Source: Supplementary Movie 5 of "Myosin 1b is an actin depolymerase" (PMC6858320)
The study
The authors use purified proteins (actin from rabbit muscle, full-length myosin 1b, Myo1b, from HEK293 cells) and TIRF microscopy to test how this motor affects the movement and polymerization of single actin filaments. There are no cells in the frames.

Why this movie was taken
It is a control for assays with active Myo1b anchored on glass. Four panels: top, 300 nM Myo1b free in solution ("in bulk"); bottom, Myo1b bound to the surface but inactivated (no motor activity). Left, filaments stabilized with phalloidin ("Stab. Fil.", phalloidin-Alexa547 in the movie legend); right, filaments polymerizing ("Pol. Fil.") from 0.6 µM actin, 10% Alexa594 labeled. All with 2 mM ATP. Grey signal is fluorescent actin. Boxes mark filaments used for kymographs; arrows mark their initial positions. The printed clock runs from 0 to 120 s, over 13 frames (about 10 s apart). Scale bar probably 5 µm, as in the other movies; not stated for this one.

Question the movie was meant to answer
Do the position and length of stabilized and polymerizing filaments change over time when Myo1b is free in solution or inactivated, and if so how?

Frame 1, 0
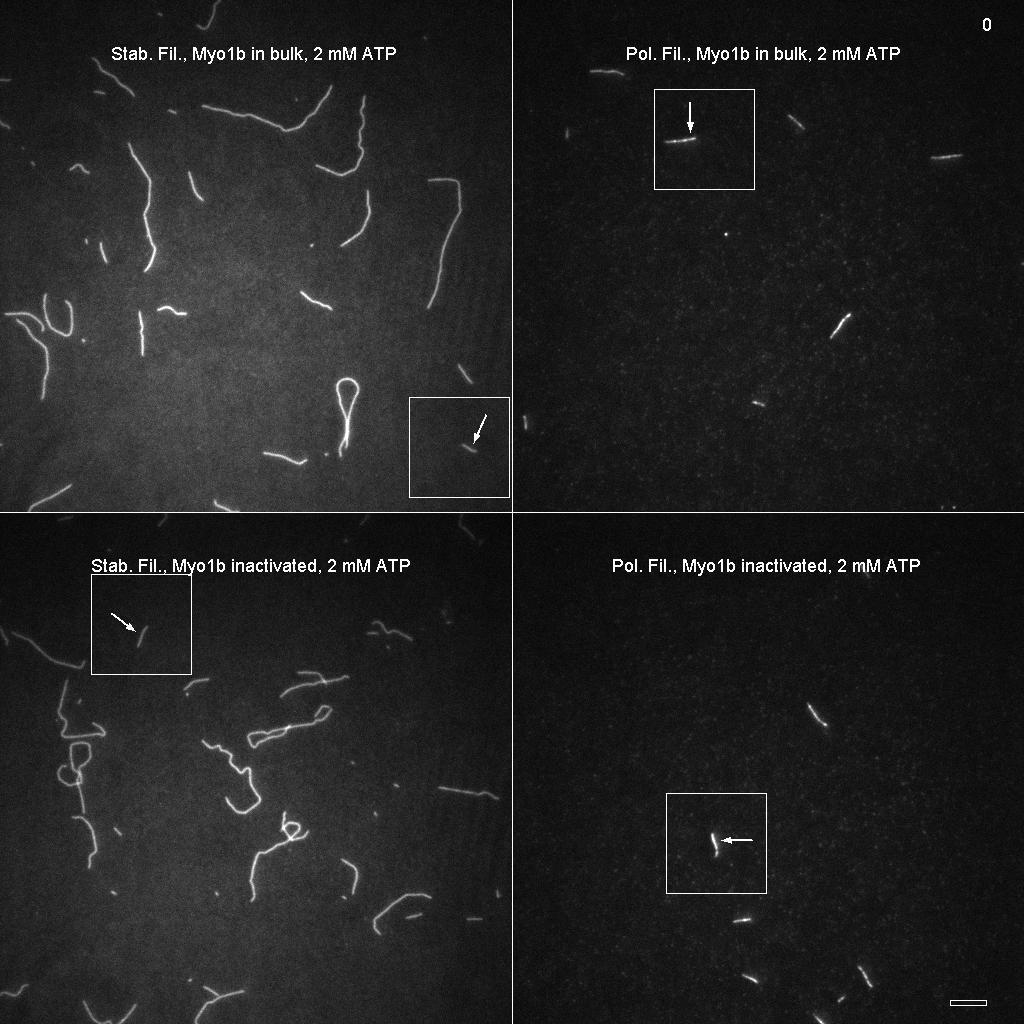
Actin filaments are polar polymers: in standard conditions the barbed end adds ATP-actin quickly, while the pointed end is close to balance at 0.6 µM monomer. Myo1b is a single-headed class I myosin that uses ATP to step toward the barbed end. When anchored, such a motor pushes against the glass and slides the filament pointed end first; it might also alter subunit exchange at an end. This control separates those requirements. Motors in bulk can bind actin but have no anchor to pull against, whereas inactivated motors are anchored but cannot do work. Phalloidin locks subunits together, so stabilized filaments mainly report sliding, while polymerizing ones report sliding and growth.

At clock 0 the stabilized filaments are already long, some nearly 20 µm if the bar is 5 µm, and many are bent or looped, as expected for semiflexible polymers lying along the surface. The polymerizing filaments are sparse and only about 1–5 µm long, consistent with early elongation. Their uneven brightness probably reflects random incorporation of the 10% labelled subunits, and the faint speckle around them is probably labelled monomer or small oligomers. One frame cannot show polarity, growth or motion; the arrows fix the starting positions for judging these.

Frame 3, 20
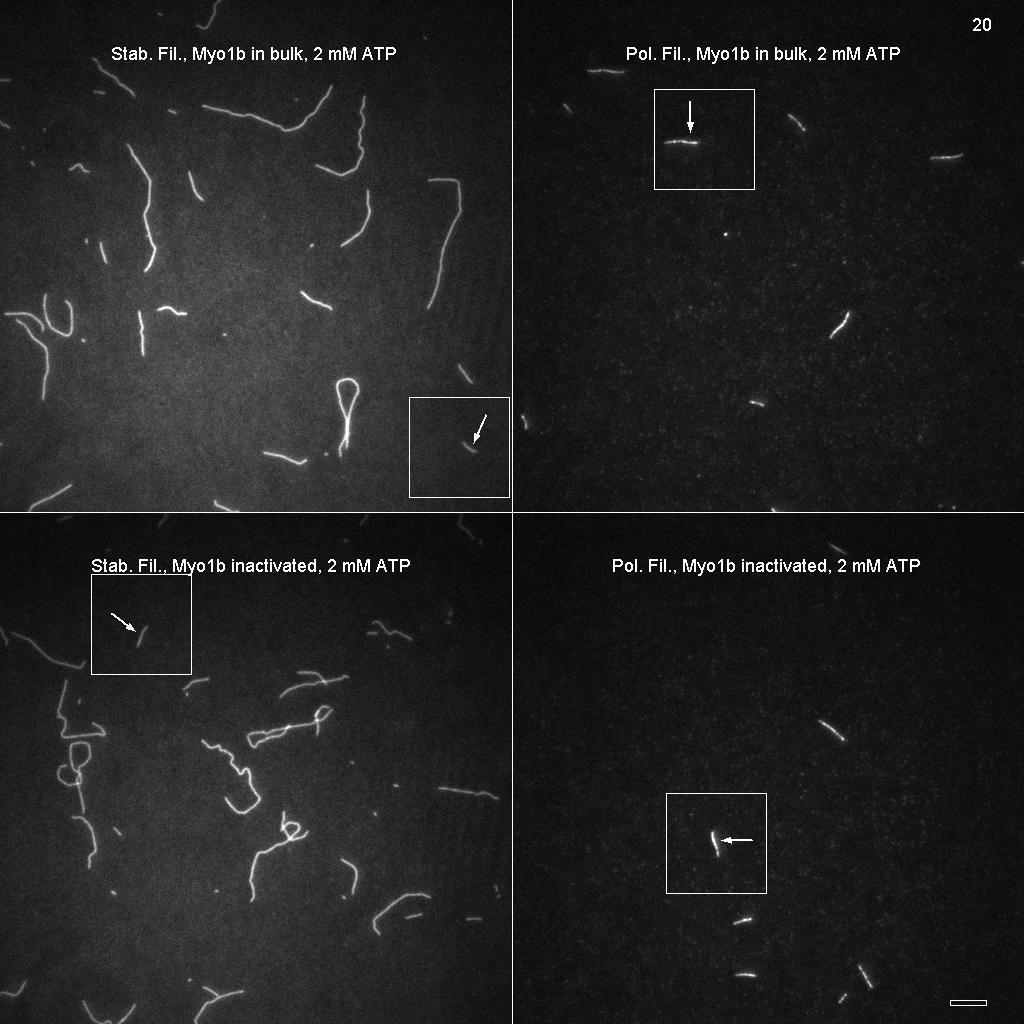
Actin assembles slowly while coordinated gliding is absent. In the polymerizing panel with Myo1b in bulk, several filaments lengthen slightly: the boxed one extends past its arrow at one end while the other holds still, by roughly 0.3 µm if the bar is 5 µm. The growing end is probably the barbed end. This is near the resolution limit, but it fits the net rate expected at 0.6 µM actin, about 5–6 subunits per second or 0.3 µm in 20 s. Free Myo1b therefore does not visibly stop elongation; in bulk assays, too, dissolved Myo1b left polymerization unchanged (PMC7522023).

With inactivated Myo1b, the boxed filament stays put with growth barely detectable, but an unboxed filament shifts nearly 3 µm and turns slightly, mostly in the first 10 s. It moves roughly along its own axis, as a gliding filament would, yet a single jump that then slows sharply, beside still neighbours, looks more like a weakly attached filament slipping and catching again. A short filament in the bulk panel wanders and turns, which is Brownian.

The phalloidin-stabilized filaments keep their lengths and positions, with one exception: with inactivated Myo1b, a looped filament shows a straight tail about 1.5 µm long at clock 20 that was absent at 10. Assembly could not add this so fast and the rest of the filament does not shorten, so a free end is probably settling into the TIRF layer.

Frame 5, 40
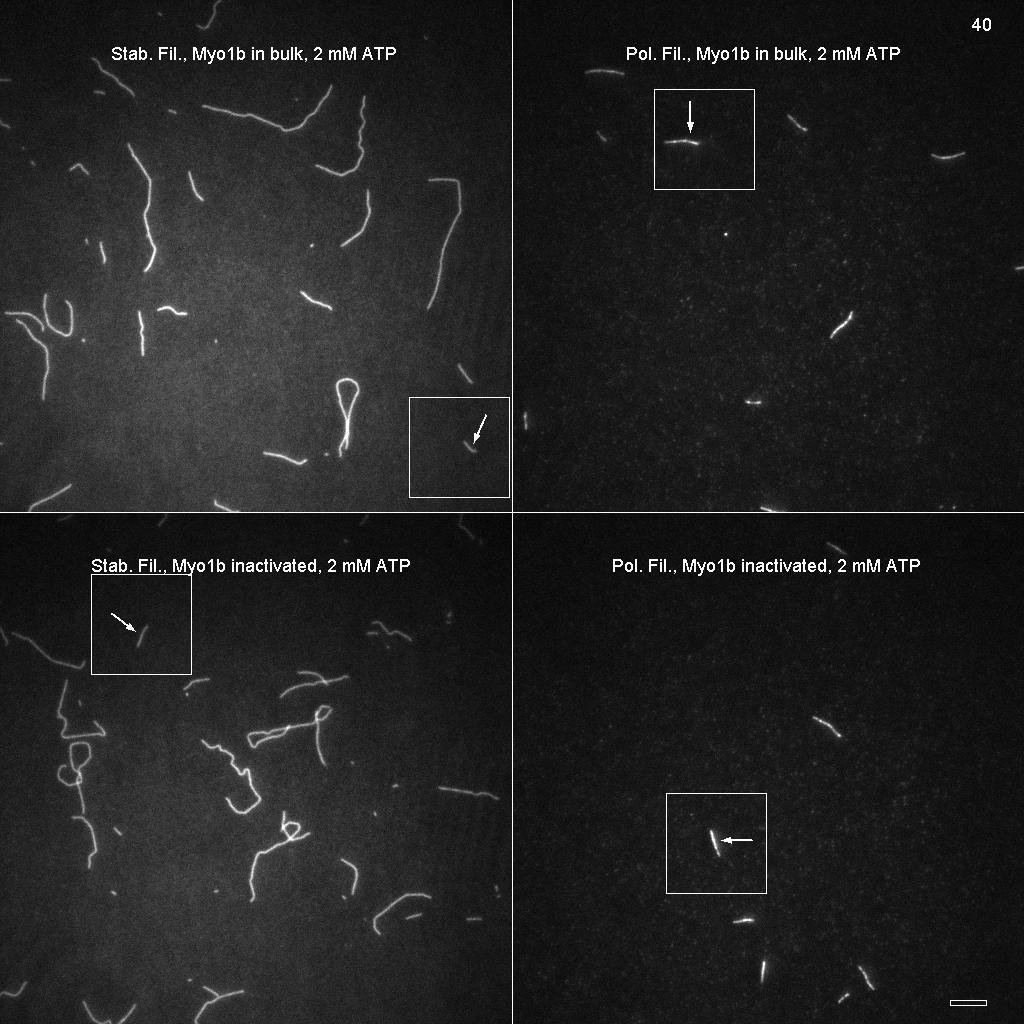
Actin keeps assembling slowly, and thermal motion, not motor work, accounts for most displacement. With inactivated Myo1b, the boxed filament stays beside its arrow and lengthens slightly, by perhaps 0.2 µm if the bar is 5 µm. That is near the resolution limit but fits ordinary barbed-end addition, so inactive motor visibly neither blocks growth nor moves this filament. The boxed filament with Myo1b in bulk also stays put, with no clear further gain.

Loosely held short filaments drift and rotate. One with inactivated Myo1b turns by nearly 90° and shifts about 2 µm, while one in bulk wanders about 6 µm, changing orientation on the way. Such turning suggests Brownian motion with few surface contacts, rather than gliding along the axis.

Among the stabilized filaments with inactivated Myo1b, the looped one's straight tail lengthens by about 4 µm, in both halves of the interval, to nearly 6 µm. This is far too fast for assembly, and the loop and the far end stay where they were, so the filament is not gliding as a whole. A free segment is probably still settling into the TIRF layer, from its held part outward. Almost all others hold their positions and lengths.

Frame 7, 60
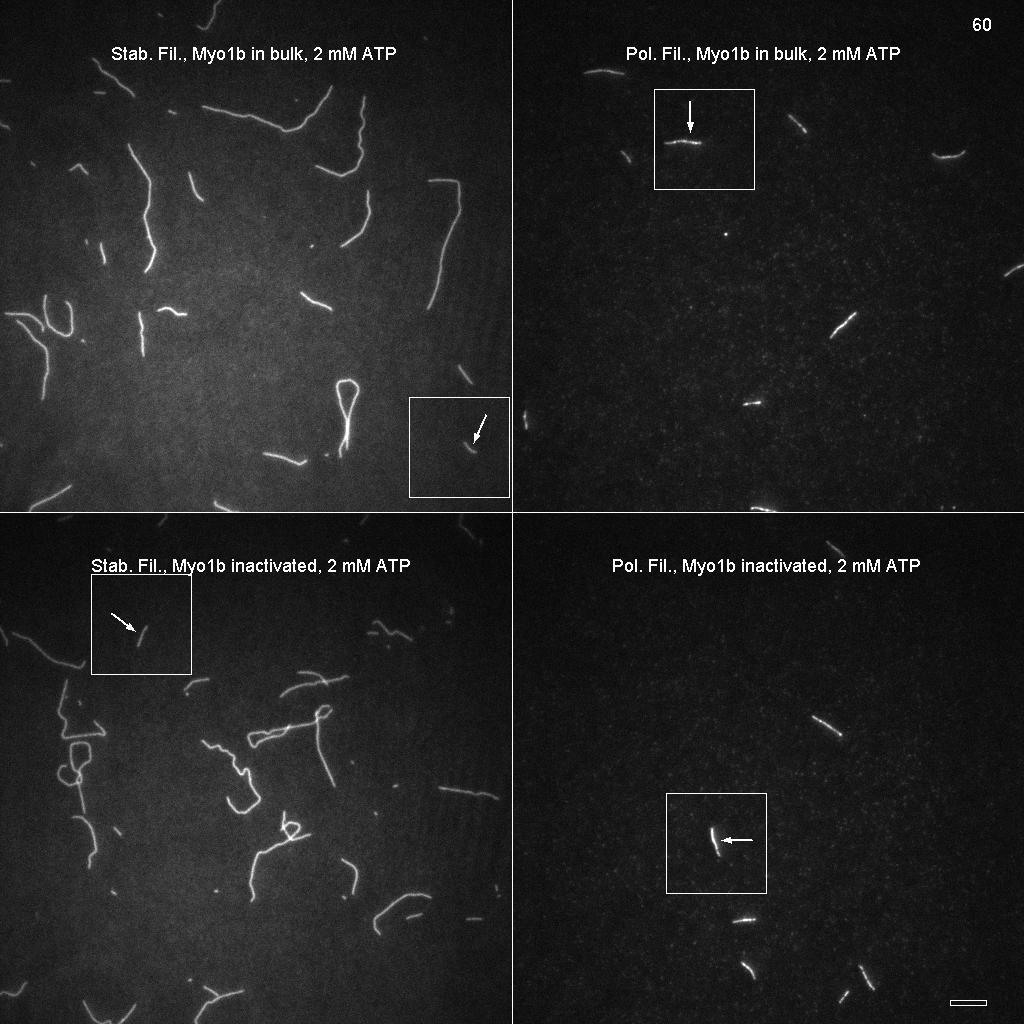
Actin keeps adding subunits slowly at filament ends under both motor conditions, again without coordinated gliding. The boxed filament with Myo1b in bulk gains roughly 0.25 µm (if the bar is 5 µm) at the end that grew earlier while its other end holds, supporting that growing end as the barbed end. The boxed filament with inactivated Myo1b gains about as much, near the resolution limit, without leaving its arrow.

Weakly held filaments still diffuse. In bulk, a short one turns and then jumps nearly 5 µm in the last 10 s. With inactivated Myo1b, one shifts sideways about 2 µm while rotating. One move looks more directed: in bulk, the end of a filament entering at the field edge advances about 1.8 µm, several times faster than growth. Diffusion along its axis is likely, but its rear is out of view, so pulling by motor adsorbed on the glass cannot be excluded.

Nearly all stabilized filaments stay put, but the looped one with inactivated Myo1b lengthens its straight tail by another 3 µm or so, in both halves of the interval. Phalloidin-bound actin would not grow this fast. The visible loop and far end neither shorten nor dim while the total visible fluorescence of the filament rises, so the added length probably comes from a segment above the TIRF layer that is still settling.

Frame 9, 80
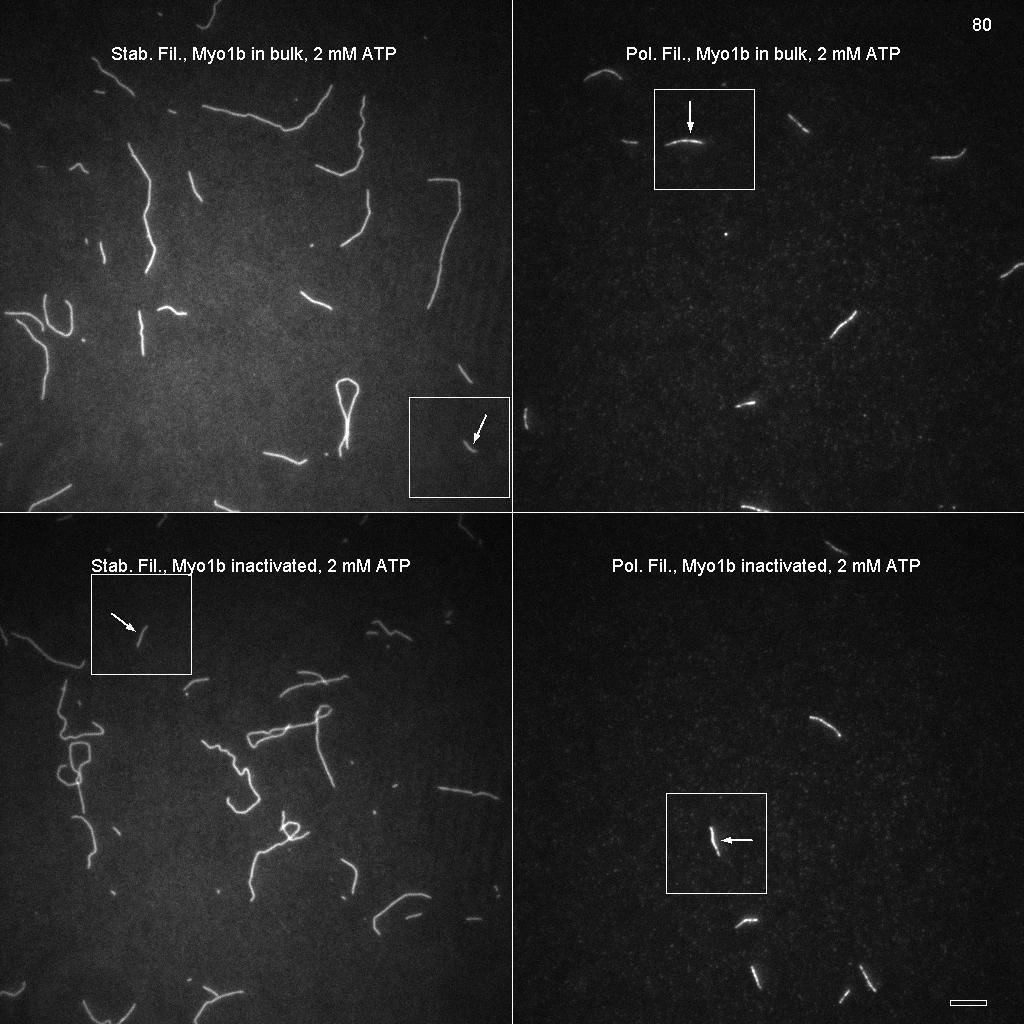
Thermal bending and diffusion dominate this interval, and coordinated gliding is still not apparent. With Myo1b in bulk, several polymerizing filaments change curvature while staying roughly in place, including the boxed one, which bows slightly. Bare actin is flexible enough for such bending at these lengths if it is held at only a few points. A short filament beside the box turns and shifts about 2 µm (if the bar is 5 µm) in the last 10 s. With inactivated Myo1b, a hooked filament straightens and jumps nearly 4 µm in the first 10 s, then comes back by about 2.5 µm, a reversal expected of diffusion and not of a polar motor; another bows. In bulk, the filament entering at the field edge slows, its end advancing only about 0.8 µm, mostly in the first 10 s.

Neither boxed polymerizing filament shows a clear length gain. The roughly 0.3 µm expected is near the resolution limit and bending could hide it, so this does not show that assembly has stopped.

The stabilized filaments hold their lengths and positions. The looped one's tail has also stopped extending and now lies still, as expected once the free segment has fully settled, and not of steady pulling by residually active motors.

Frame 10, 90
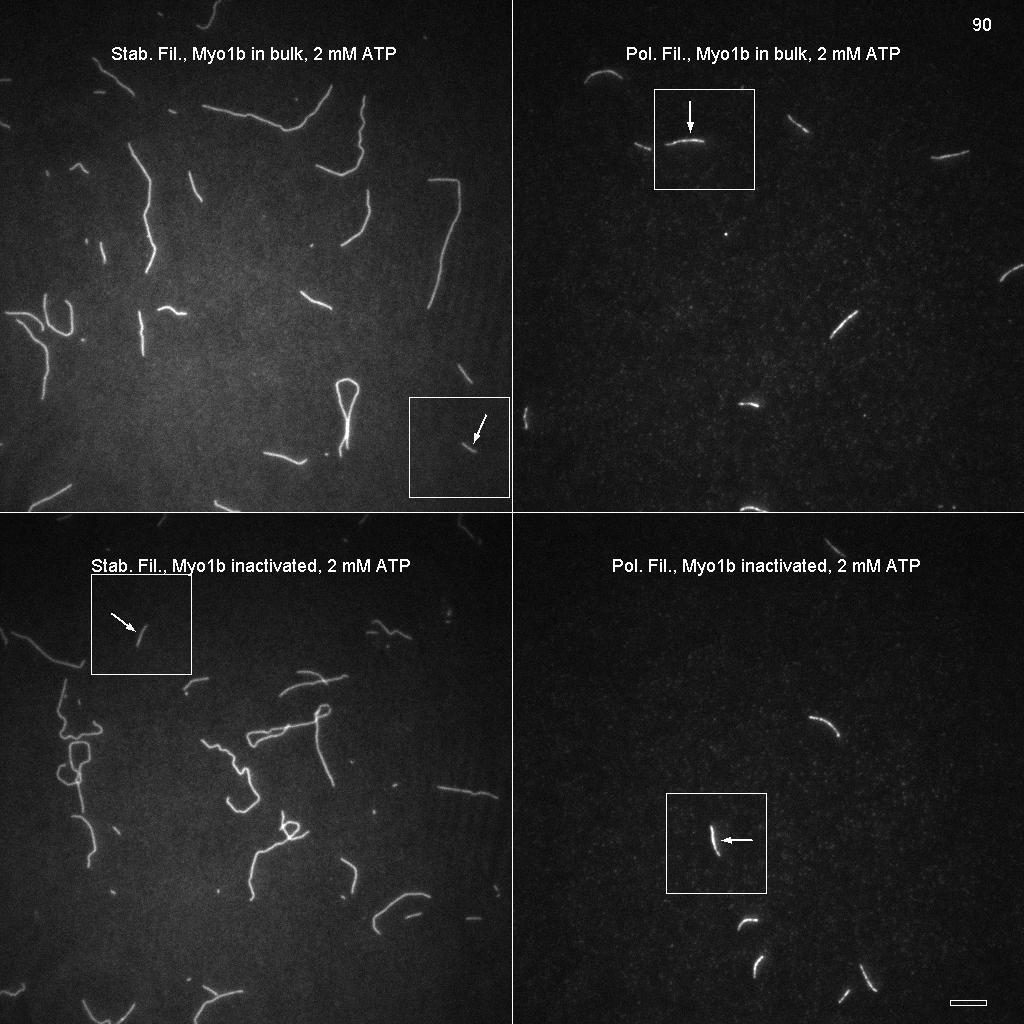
Thermal fluctuation again accounts for nearly all the movement, and neither free nor inactivated Myo1b produces directed sliding. With Myo1b in bulk, the short filament beside the box shifts nearly 2 µm (if the bar is 5 µm) and tilts, while a hooked filament straightens almost in place. With inactivated Myo1b, one short filament goes from nearly straight to clearly bowed. Such bending fits loosely held actin whose free segments fluctuate between a few contacts.

The boxed polymerizing filaments stay beside their arrows. Only about 0.15 µm of growth is expected in 10 s, so the lack of a clear gain says little about assembly.

Phalloidin-stabilized filaments keep their lengths and paths. The looped one's tail remains still, further weakening the case for steady pulling by residual active motors. In bulk, a tiny fragment that was a faint blur becomes a sharper spot, probably as it settles closer to the glass.

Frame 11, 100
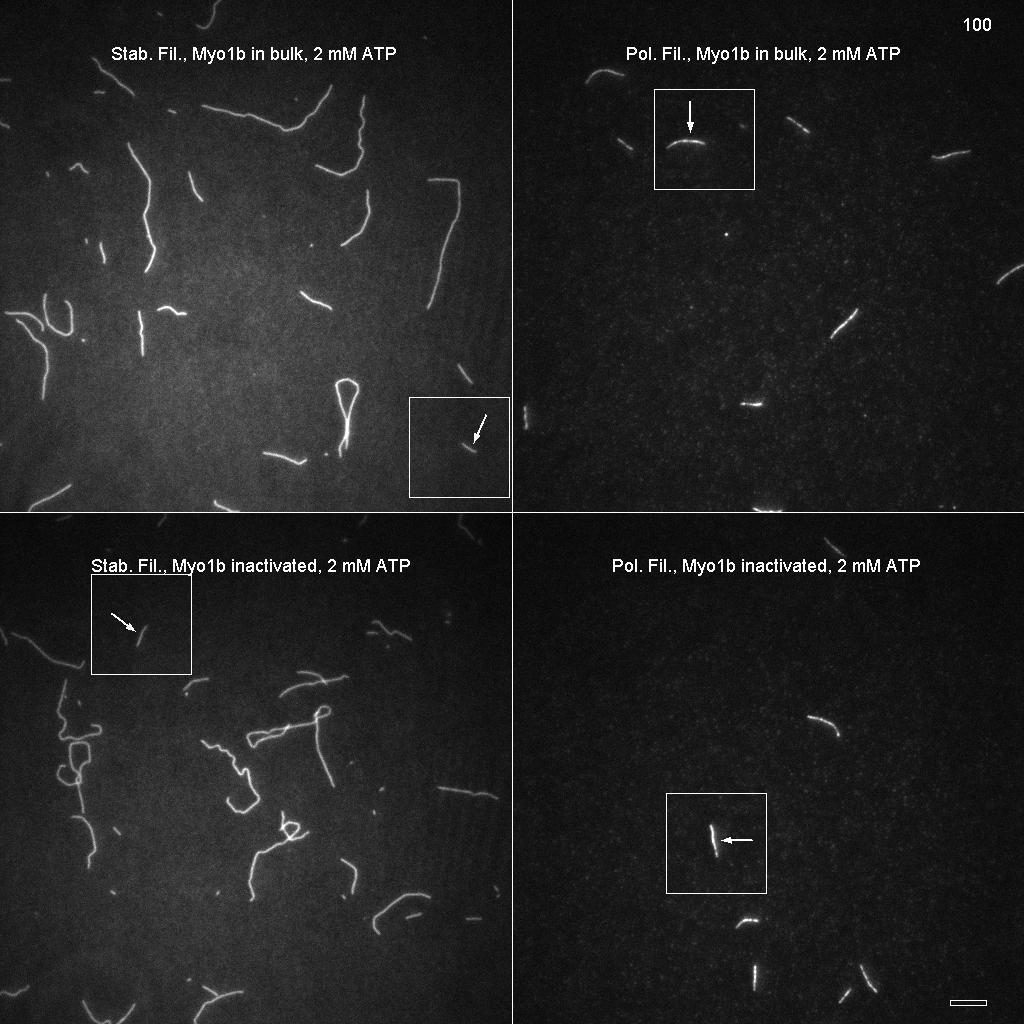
Thermal motion again accounts for the visible changes, and its reversibility is informative. With inactivated Myo1b, the polymerizing filament that had become clearly bowed is straight again and displaced by about 1–2 µm (if the bar is 5 µm), and the boxed one also straightens slightly beside its arrow. With Myo1b in bulk, the boxed filament bows more strongly without leaving its place, while the short one beside it moves about 2 µm farther from the box and tilts. Shape changes that reverse within 10 s fit loosely held actin fluctuating between sparse contacts, rather than steady pulling by motors.

Neither boxed polymerizing filament gains measurable length; bending would hide the small growth expected.

Phalloidin-stabilized filaments hold their lengths and paths, including the looped one. With inactivated Myo1b, a tiny fragment appears to shift nearly 2 µm, probably by diffusion, while longer neighbours stay still, as expected if they have more surface contacts.

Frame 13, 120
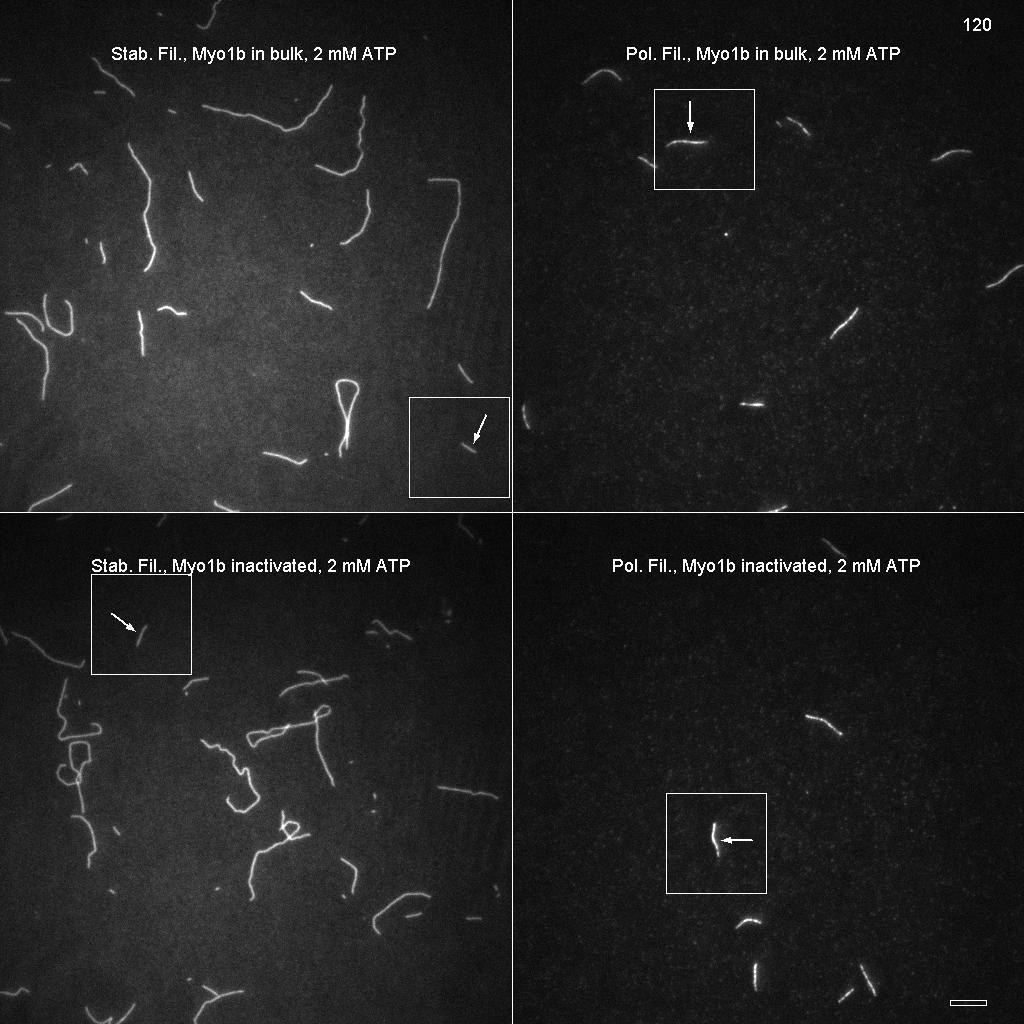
Actin ends the movie still being bent and moved by thermal forces, with no coordinated sliding under either free or inactivated Myo1b. With Myo1b in bulk, the short filament beside the box reverses its earlier drift and returns toward the box by about 4 µm (if the bar is 5 µm), mostly in the first 10 s. Back-and-forth movement fits diffusion, not a motor working along a fixed polarity. The filament entering at the field edge is different: its end speeds up again and advances about 1.6 µm in 20 s, far beyond growth, without reversing.

The boxed filament in bulk stays at its arrow and straightens. Its ends lie roughly 0.3 µm farther apart, but unbending accounts for part of this, leaving little measurable growth. With inactivated Myo1b, the boxed filament bends again in place, while another loses its bow.

Phalloidin-stabilized filaments hold their lengths and paths, including the looped one; only tiny fragments shift.

Over 120 s, then, slow net assembly continues in both polymerizing conditions, by about 1.3 µm per filament in each, but sustained sliding is absent apart from that one edge filament. This suggests that gliding needs Myo1b to be both anchored and active; subtle effects on growth remain unresolved here.

